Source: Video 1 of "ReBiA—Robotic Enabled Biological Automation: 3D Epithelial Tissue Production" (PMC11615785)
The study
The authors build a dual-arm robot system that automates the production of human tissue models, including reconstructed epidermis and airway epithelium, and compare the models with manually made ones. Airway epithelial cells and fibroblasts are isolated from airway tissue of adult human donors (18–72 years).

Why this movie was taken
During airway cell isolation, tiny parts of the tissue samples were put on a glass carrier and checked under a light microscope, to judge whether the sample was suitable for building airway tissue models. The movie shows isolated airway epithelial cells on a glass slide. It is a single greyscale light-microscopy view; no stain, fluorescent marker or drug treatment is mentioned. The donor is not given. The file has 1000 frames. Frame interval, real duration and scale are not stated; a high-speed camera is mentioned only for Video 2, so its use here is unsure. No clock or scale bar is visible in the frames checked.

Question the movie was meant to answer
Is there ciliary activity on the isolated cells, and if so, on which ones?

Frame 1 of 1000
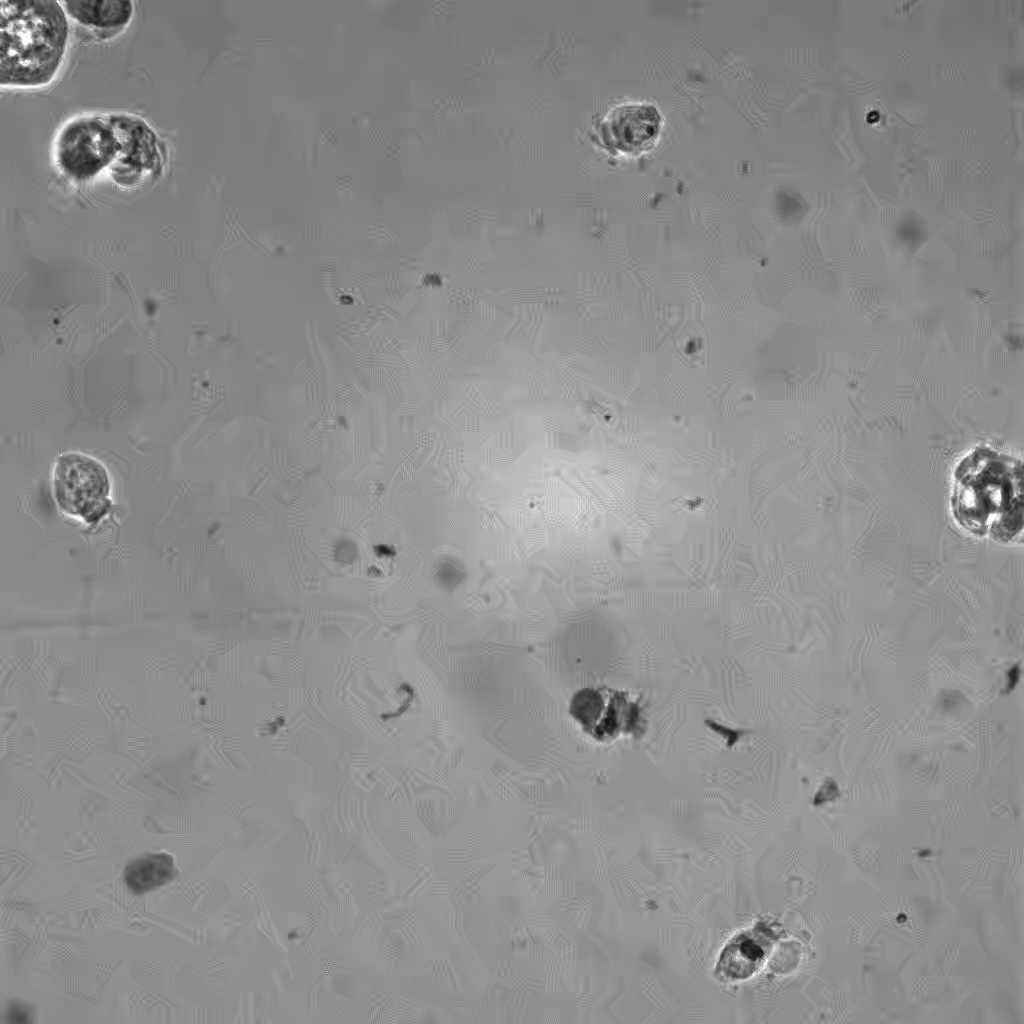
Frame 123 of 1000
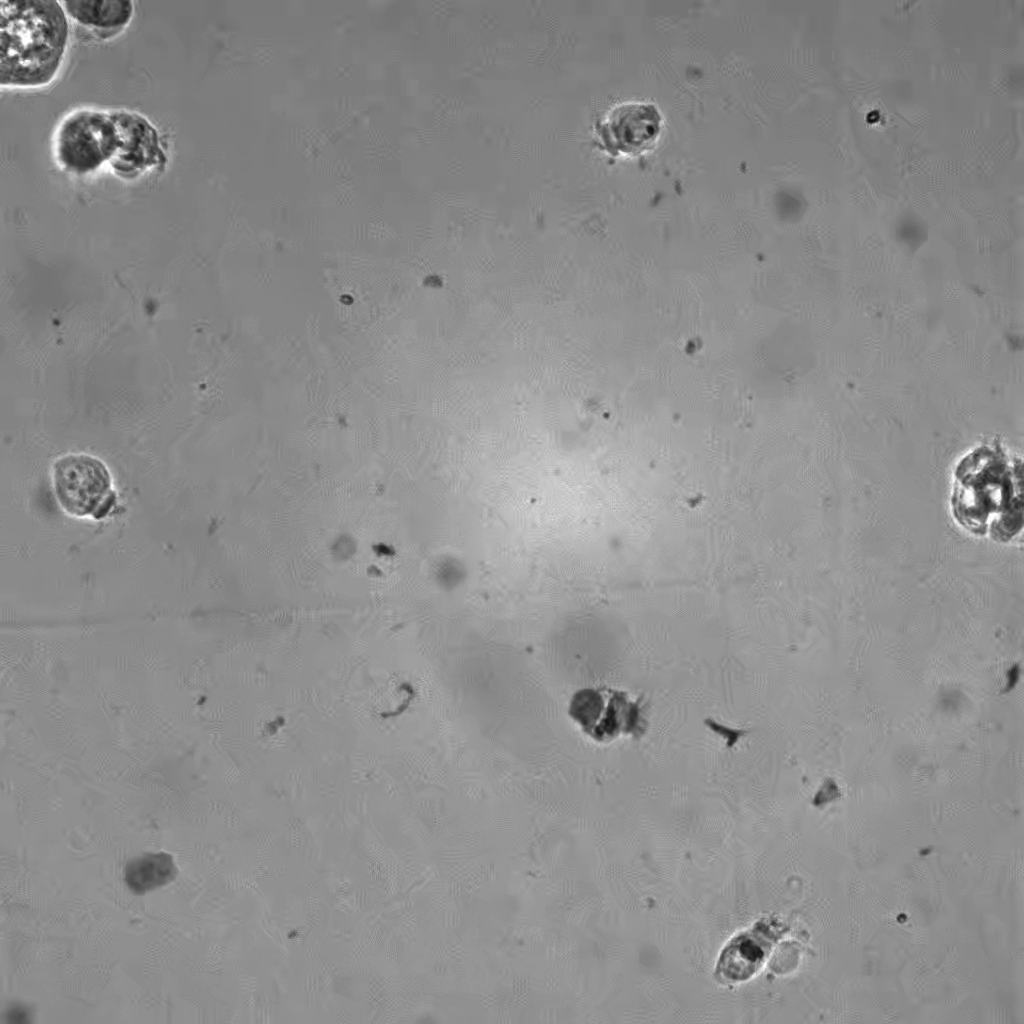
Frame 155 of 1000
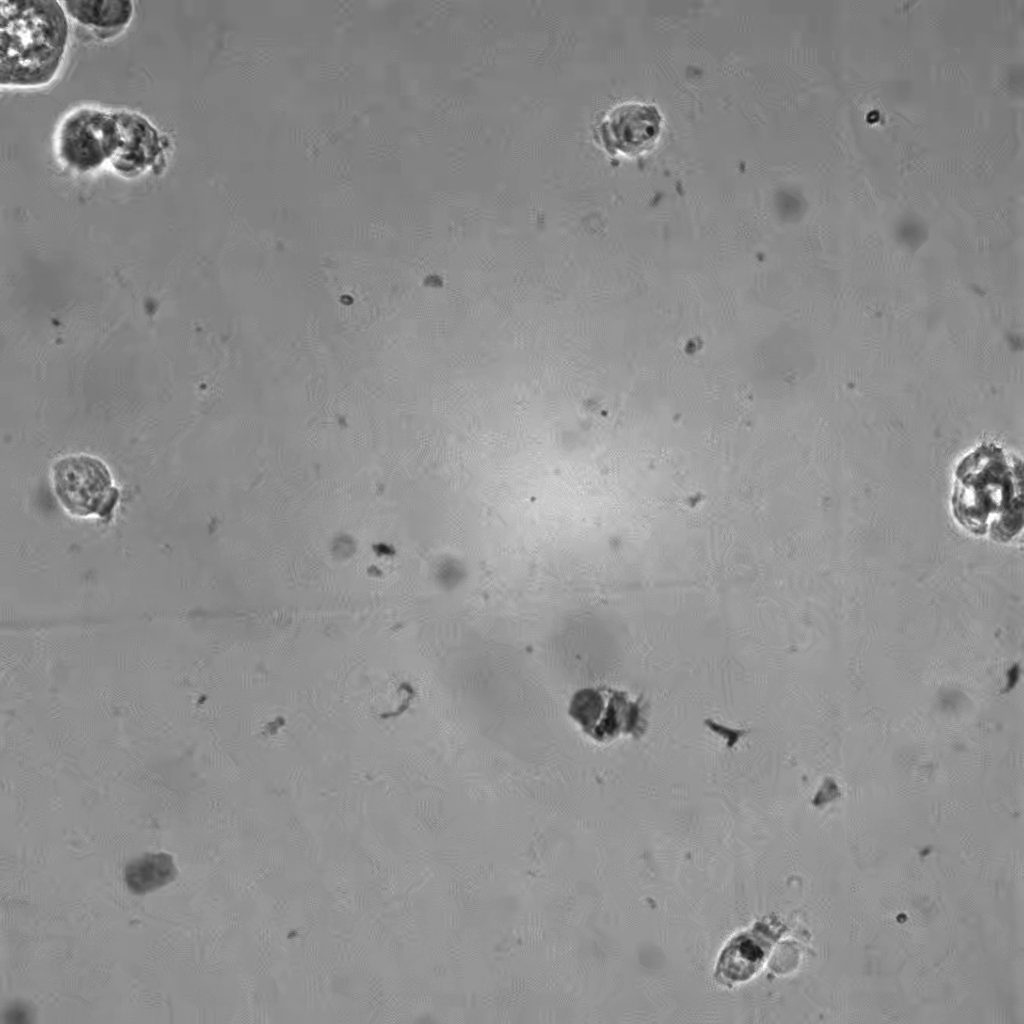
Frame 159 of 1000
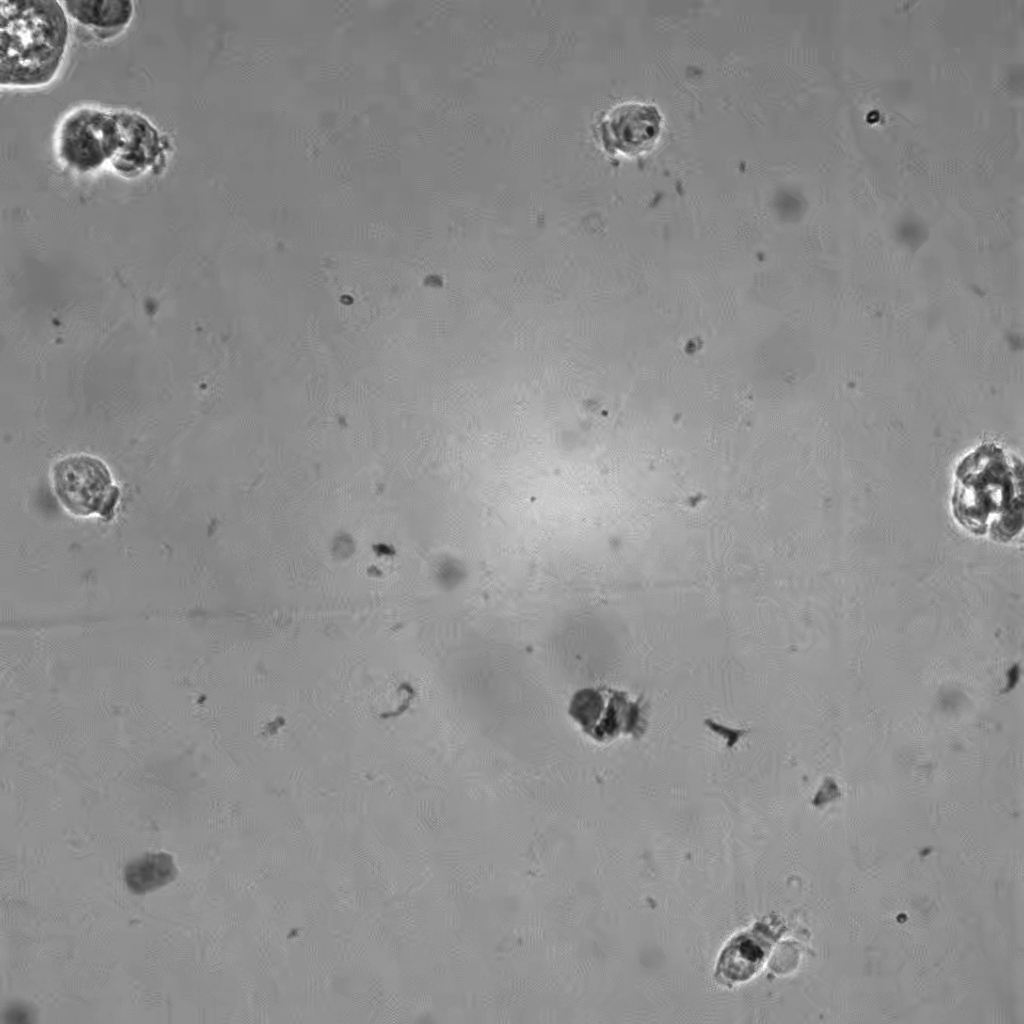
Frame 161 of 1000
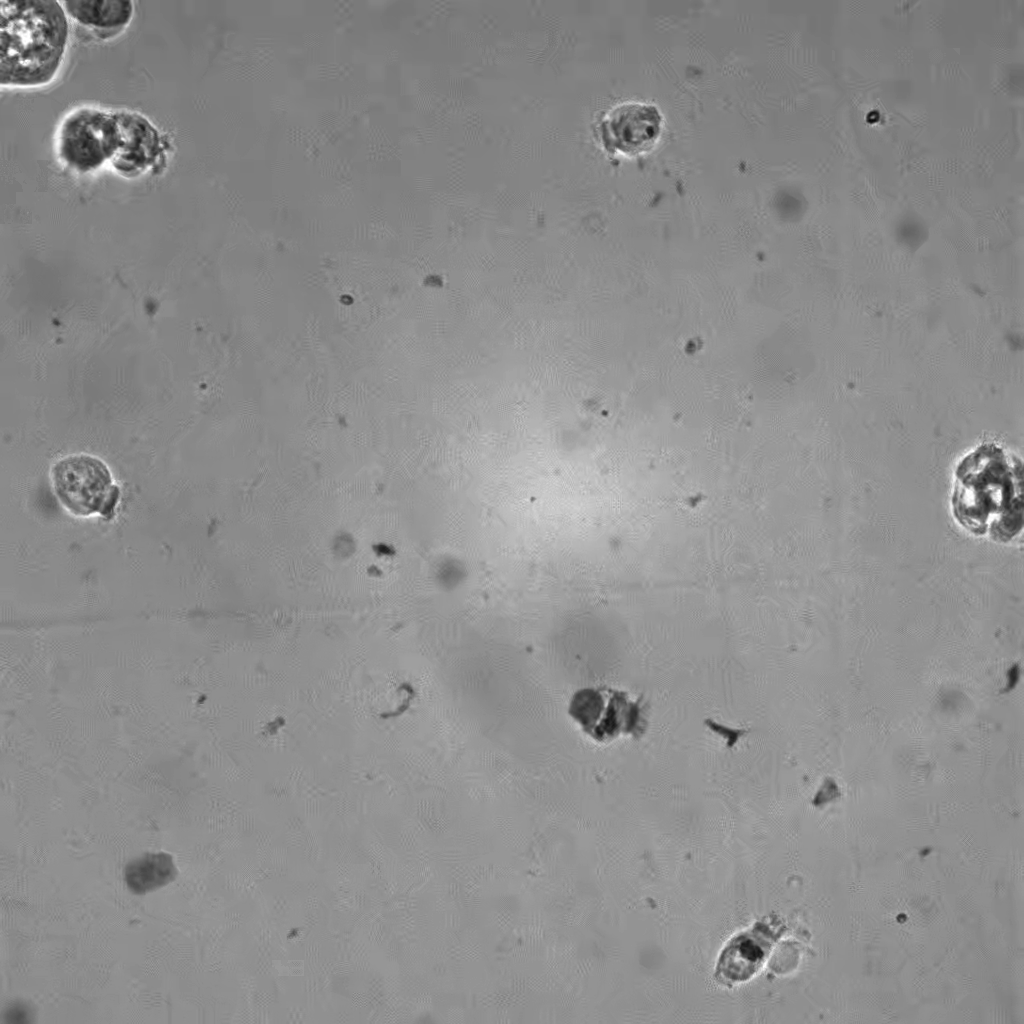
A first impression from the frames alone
The inner cell's orbit slows as its cilia come to face away from the partner. Seen: early wisps sit on the side facing the oval cell, roughly crosswise to the line joining the pair, and the cell moves away from them round its partner. By 891-999 a clear tuft faces nearly straight away from the partner, and the orbit slows although the 23-frame beat continues. Inference: thrust has rotated from tangential, which drives an orbit, to nearly radial, which presses the cell on its partner. The motion may therefore stop itself by geometry without any loss of ciliary power. The tuft changed direction much more than the joining line did, so the cell rolled or slipped on its partner, perhaps like one wheel on another.

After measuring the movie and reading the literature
Airway cell rolls past its partner, then stalls
In one pair of loose airway cells, one cell rolls part of the way round the other and slows, but its final slowing comes well after its hair tuft had come to point away from the partner, so that turning alone does not explain the stop; the cause remains open.

The proposed explanation fails its own timing test, and my first alternative, a bleb in the way, failed too. Depth, stroke direction and a second pair are unavailable, so the cause stays untested. Everything below is one pair in one movie.

What is seen: among loose human airway cells, a round cell moves about 60 px up and part of the way round an oval ciliated neighbour. The joining line turns at 7 to 10 degrees per 100 file frames until frame 600, about 6 from 700 to 900, and 2.9 in the last hundred, for all four partner centres tried. The beating wisps start at the lower left and end as a clear tuft at the top, with nearly the same beat period.

If thrust along the tuft drove the orbit and became radial, slowing should follow alignment. The first slowing does overlap the tuft's arrival at the rim. But in five of five samples at 681-841 the tuft already lies within 10 degrees of the joining line while the cell keeps moving, and during the final fall it lies 22-25 degrees off. Speed shows no significant relation to the projected tangential part. The orbit is fastest when the tuft is out of plane. The tuft never appears clearly on the left rim, so the cell rolls out of the image plane, unlike a wheel turning on a wheel. Only projected angles were measured, and cilia push fluid mainly along the cell surface (established knowledge).

Rival causes were tested. A pale bleb of the partner emerges from about 681, but the gap to it stays at 8-10 px while speed falls, and slowing began earlier. The beating tips close from 25 to about 5 px from the cell above, and the last fall begins at 10 px or less. This is the best guess at about 35%, but both quantities trend with time, and it does not explain the first slowing. Free particles drift: 67 of 126 moved, 59 of them upward, confirmed by backward tracking; the drift is slower than the cell and continues to the end. One unpaired ciliated cell turns its tuft by about 130 degrees and also ends tuft-up, so turning needs no partner, though this cell does not stall.

The source paper uses the movie only to show beating; Figures 1, 5 and 8 do not show the experiment. The nearest opened paper, PMC11888266, links cilia arrangement to motion in large airway aggregates. What is left is a small new case of cilia-bearing cells rolling and slowing, without an established cause. Video 2 has no loose pairs. My literature search was limited.

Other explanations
1. Thrust along the tuft turns radial (reader): about 15%. For: tuft crosswise early, roughly outward late; beat continues; early slowing at 600-740 does overlap the tuft's arrival at the rim. Against: alignment is reached by 681, about 160-200 frames before the final fall; speed vs projected tangential part rho 0.31 (p 0.29, n 14 samples), late part -0.53 (p 0.14, n 9), neither significant; orbit is fastest at 300-600 when the tuft is out of plane. Cilia drive fluid mainly along the surface (established knowledge).
2. Wheel rolling on wheel in the plane: under 5%; the tuft does not pass the left rim.
3. The partner's bleb blocks the orbit: lowered to about 10%. It emerges at about 681, but the rim gap is constant at 8-10 px from 721 to 981 while the orbit falls from about 6 to 2 (rho -0.32, p 0.25). The first slowing also starts before it appears. This went against my first reading.
4. Passive drift: contributes, about 15% as main cause of motion. The cell moves at 5-10 px/100, several times the drift; drift does not stop late.
5. Lone cell: 1 of 1 unpaired ciliated cell measured turns its tuft from 47 to -83 deg, 12-18 deg/100, slowing mildly to 11.6 at 800-1000. So turning and an upward tuft need no partner, but the near-stop is not reproduced.
6. Loss of ciliary power: under 8%; period kept. Late beat signal and speed are anticorrelated (rho -0.87, n 9).
7. Tracking artefact: fitted radius varies 25-31 px, so window speeds are uncertain by more than fit errors; the slowing is visible by eye.

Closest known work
PMC11888266 (AggreBots; passages read) is nearest: in human airway ciliated aggregates the arrangement of active cilia changes translation and rotation; symmetric hybrids rotate in place. Same: cilia placement sets motion. Differs: aggregates of hundreds of cells, no two-cell pair, no stall.
PMC10811512 (Anthrobots; passages read): circular or linear paths follow cilia pattern; evenly ciliated bodies hardly move.
PMC8187229, PMC5829160, PMC10300678: openings only, not opened; theory of related swimming or contact.
Left as new: a single description of one loose two-cell pair that rolls and slows.

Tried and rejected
Circle tracker of a check locked on a wrong position; that of a check saturated its score; both dropped for the free-arc circle fit. Fixed-radius beat map gave false peaks at the partner's edge; replaced by a tracked rim with beat-band filter, whose angles at about 280-600 are still not trusted (whole-rim wobble, focus or compression). One crop missed the lone cell, redone in a check. Small-patch drift had outliers. Partner centre placed by eye. Bleb-as-stopper, which I first favoured, failed its gap test. No scale or frame rate, so no Hz or micrometres.

